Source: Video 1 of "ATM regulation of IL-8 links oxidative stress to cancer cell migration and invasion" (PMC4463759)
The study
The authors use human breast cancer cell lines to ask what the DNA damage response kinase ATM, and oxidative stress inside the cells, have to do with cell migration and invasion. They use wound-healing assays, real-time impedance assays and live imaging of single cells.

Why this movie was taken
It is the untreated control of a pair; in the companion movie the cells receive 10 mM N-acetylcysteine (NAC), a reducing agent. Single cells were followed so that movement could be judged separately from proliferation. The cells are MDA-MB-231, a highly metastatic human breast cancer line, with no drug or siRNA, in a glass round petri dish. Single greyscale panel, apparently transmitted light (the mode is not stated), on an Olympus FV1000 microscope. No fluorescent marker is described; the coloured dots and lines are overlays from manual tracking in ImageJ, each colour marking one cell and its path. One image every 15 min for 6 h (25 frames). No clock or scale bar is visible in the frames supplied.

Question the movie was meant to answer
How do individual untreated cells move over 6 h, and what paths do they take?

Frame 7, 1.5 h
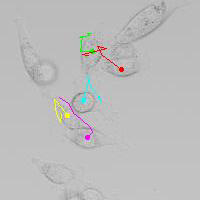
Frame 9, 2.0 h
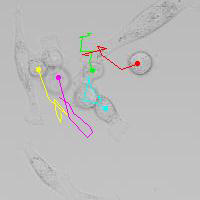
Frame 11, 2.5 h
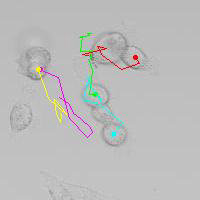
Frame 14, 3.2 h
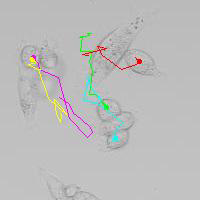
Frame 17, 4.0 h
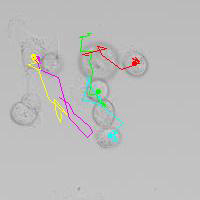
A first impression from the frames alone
A cell's long axis seems to be remembered through collapse, division and daughter re-spreading. Seen: the spindle lies along one diagonal at 1.2-2.2 h, collapses by 2.5 h, re-spreads along much the same diagonal at 3.2 h and is a sphere by 3.5 h. The two bodies that replace it at 4.2 h are lined up roughly along that diagonal, and the daughter spindle at 6.0 h has nearly the same orientation and location. The long thin cell at the opposite side also rounds at 2.2 h and re-lengthens along its old axis by 2.8-3.2 h. Established: mitotic cells can keep retraction fibres and residual adhesions that orient the spindle and guide re-spreading. Inference: adhesive remnants on the glass act as a memory that restores polarity after rounding, so apparently erratic cells may reuse old tracks. This is only one lineage plus one other cell.

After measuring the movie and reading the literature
Re-spreading cells seldom recover their old axis
In three of eight cases in which a breast cancer cell became round and lengthened again, it came back close to its old direction, which is no better than chance in so small a sample, and the two cells that replaced the main one soon turned away from its direction.

The tests that could be run came out against a general memory of cell axis; the direct tests (fibre or integrin labelling, removal of remnants, many divisions) cannot be run on these movies.

Cells rounding up for division can stay tied to the dish by thin retraction fibres, along which daughters re-spread. The first reader saw such a memory in one granular MDA-MB-231 cell. Part of the description holds. The spindle lies at 33-40 degrees, collapses within one 15 min step and is elongated again at about 50 degrees by frame 14, though about 32 um from its earlier place. It becomes a sphere and is replaced by two smaller bodies, presumably by division; no chromosome marker proves it. The left cell also returns within 13-21 degrees.

The claim of continuity through division fails in the 1 lineage that shows it. The pair begins at 35 degrees but by frame 22 lies at -24. The presumed daughter stands at 71-77 degrees in frame 24 and reaches 42-45 only in frame 25. The match depends on which frames are chosen.

I counted every round-and-re-lengthen event I could measure: 8 events, 7 cells, 4 movies. Three return within 21 degrees: the spindle, the left cell and a simut-p53 cell. Five change by 37-74 degrees: cyan, red, siATM and a NAC-treated cell twice. The mean change, 39 degrees, does not differ from chance (P = 0.26 uniform, 0.19 shuffled); without the reader's own two cells it is 47 (P = 0.58). Smaller subsets gave shuffled P of 0.07-0.10, so a weak tendency remains possible. Events were picked by eye and treatments pooled; this speaks only of these cells.

The abandoned arm left no visible trace: texture falls from 8.0 to 0.43 in frame 11, as on empty glass, while a faint protrusion in frame 12 registers 1.19. Finer fibres could be missed. In the simut-p53 cell, end processes do stay visible while the body is round, so attachment may preserve the axis in that one cell.

My explanation, incomplete detachment, neighbour contact or chance for the first re-spreading and frame choice for the last match, is inference. The source paper uses these movies for speed and path only. The principle is already in print, with its weakening by oncogenic Ras; slipping fibres in non-mitotic rounding and footprints guiding migration are known too. Nothing secure is left as new.

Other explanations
1. Adhesive remnants or retraction fibres set re-spreading and division (reader; about 0.15). For: established in other cells; the simut-p53 cell keeps visible end processes while its body is round and re-lengthens along them. Against: 5 of 8 events change axis, no trace on the old arm, pair rotates. Not directly testable: no membrane or integrin label.
2. Incomplete detachment or contact with the red cell, which touches the flank in frames 11-14. Part of the best explanation; untested, one event.
3. Identity error (about 0.10): 15 min gaps, a 37 um jump, defocused bodies passing (frame 23). Against: a large granular cell is present in the same place in frames 11-17 and the later bodies are smaller. Applies equally to the counterexamples, notably red (2.75 h) and the NAC cell.
4. Chance: a random axis lies within 16 degrees in about 18% of cases (16/90).

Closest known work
Nearest, PMC7614879 (opened by keyword): adhesions and retraction fibres carry memory of interphase shape; control MCF10A daughters take the mother's footprint, while oncogenic Ras breaks fibres, misorients division and lets daughters leave it. Same idea, directly measured; differs in cell line. MDA-MB-231 being KRAS-mutant is recalled knowledge, not tested here; it would fit weak memory.
PMC10165398 (opened by keyword): interphase HeLa cells rounded by Accutase leave retraction fibres whose tips slip, unlike in mitosis. Relevant to the first collapse; theirs is enzyme-induced.
PMC8257581 (opened by keyword): MDCK cells leave long-lived footprints that guide later paths on micropatterns. Same as 'reuse old tracks'; no rounding or division.
PMC4910015, PMC7521479 (not opened, abstracts): interphase axis to spindle orientation.
Left as new: nothing secure; at most an unproven hint about spontaneous non-mitotic rounding.

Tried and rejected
- Automatic masks of movies 3-5: siNC angles not counted because cells merge; the simut-p53 mask included the processes (aspect ratio 1.49 when round), so the body was re-measured (1.05).
- A check also ran the test with by-eye NAC angles (50, 35 degrees change); replaced in a check by measured ones (37, 56). With five or six events the shuffled P was 0.10 and 0.07, uniform 0.44 and 0.22: not significant, but closer to the reader's view than the full set. A check failed on a syntax error.
- Weak entries: the cyan post angle is a mean of 60 and 81 (aspect ratio 1.3-1.4); NAC frame 23 has aspect ratio 1.3 and a clipped mask; two NAC events are one cell; the cyan frame 2 mask failed.
- Events were found by eye, not by a blind rule, and treatments are pooled.
- Not possible here: fibre or integrin imaging, ablation, many divisions.

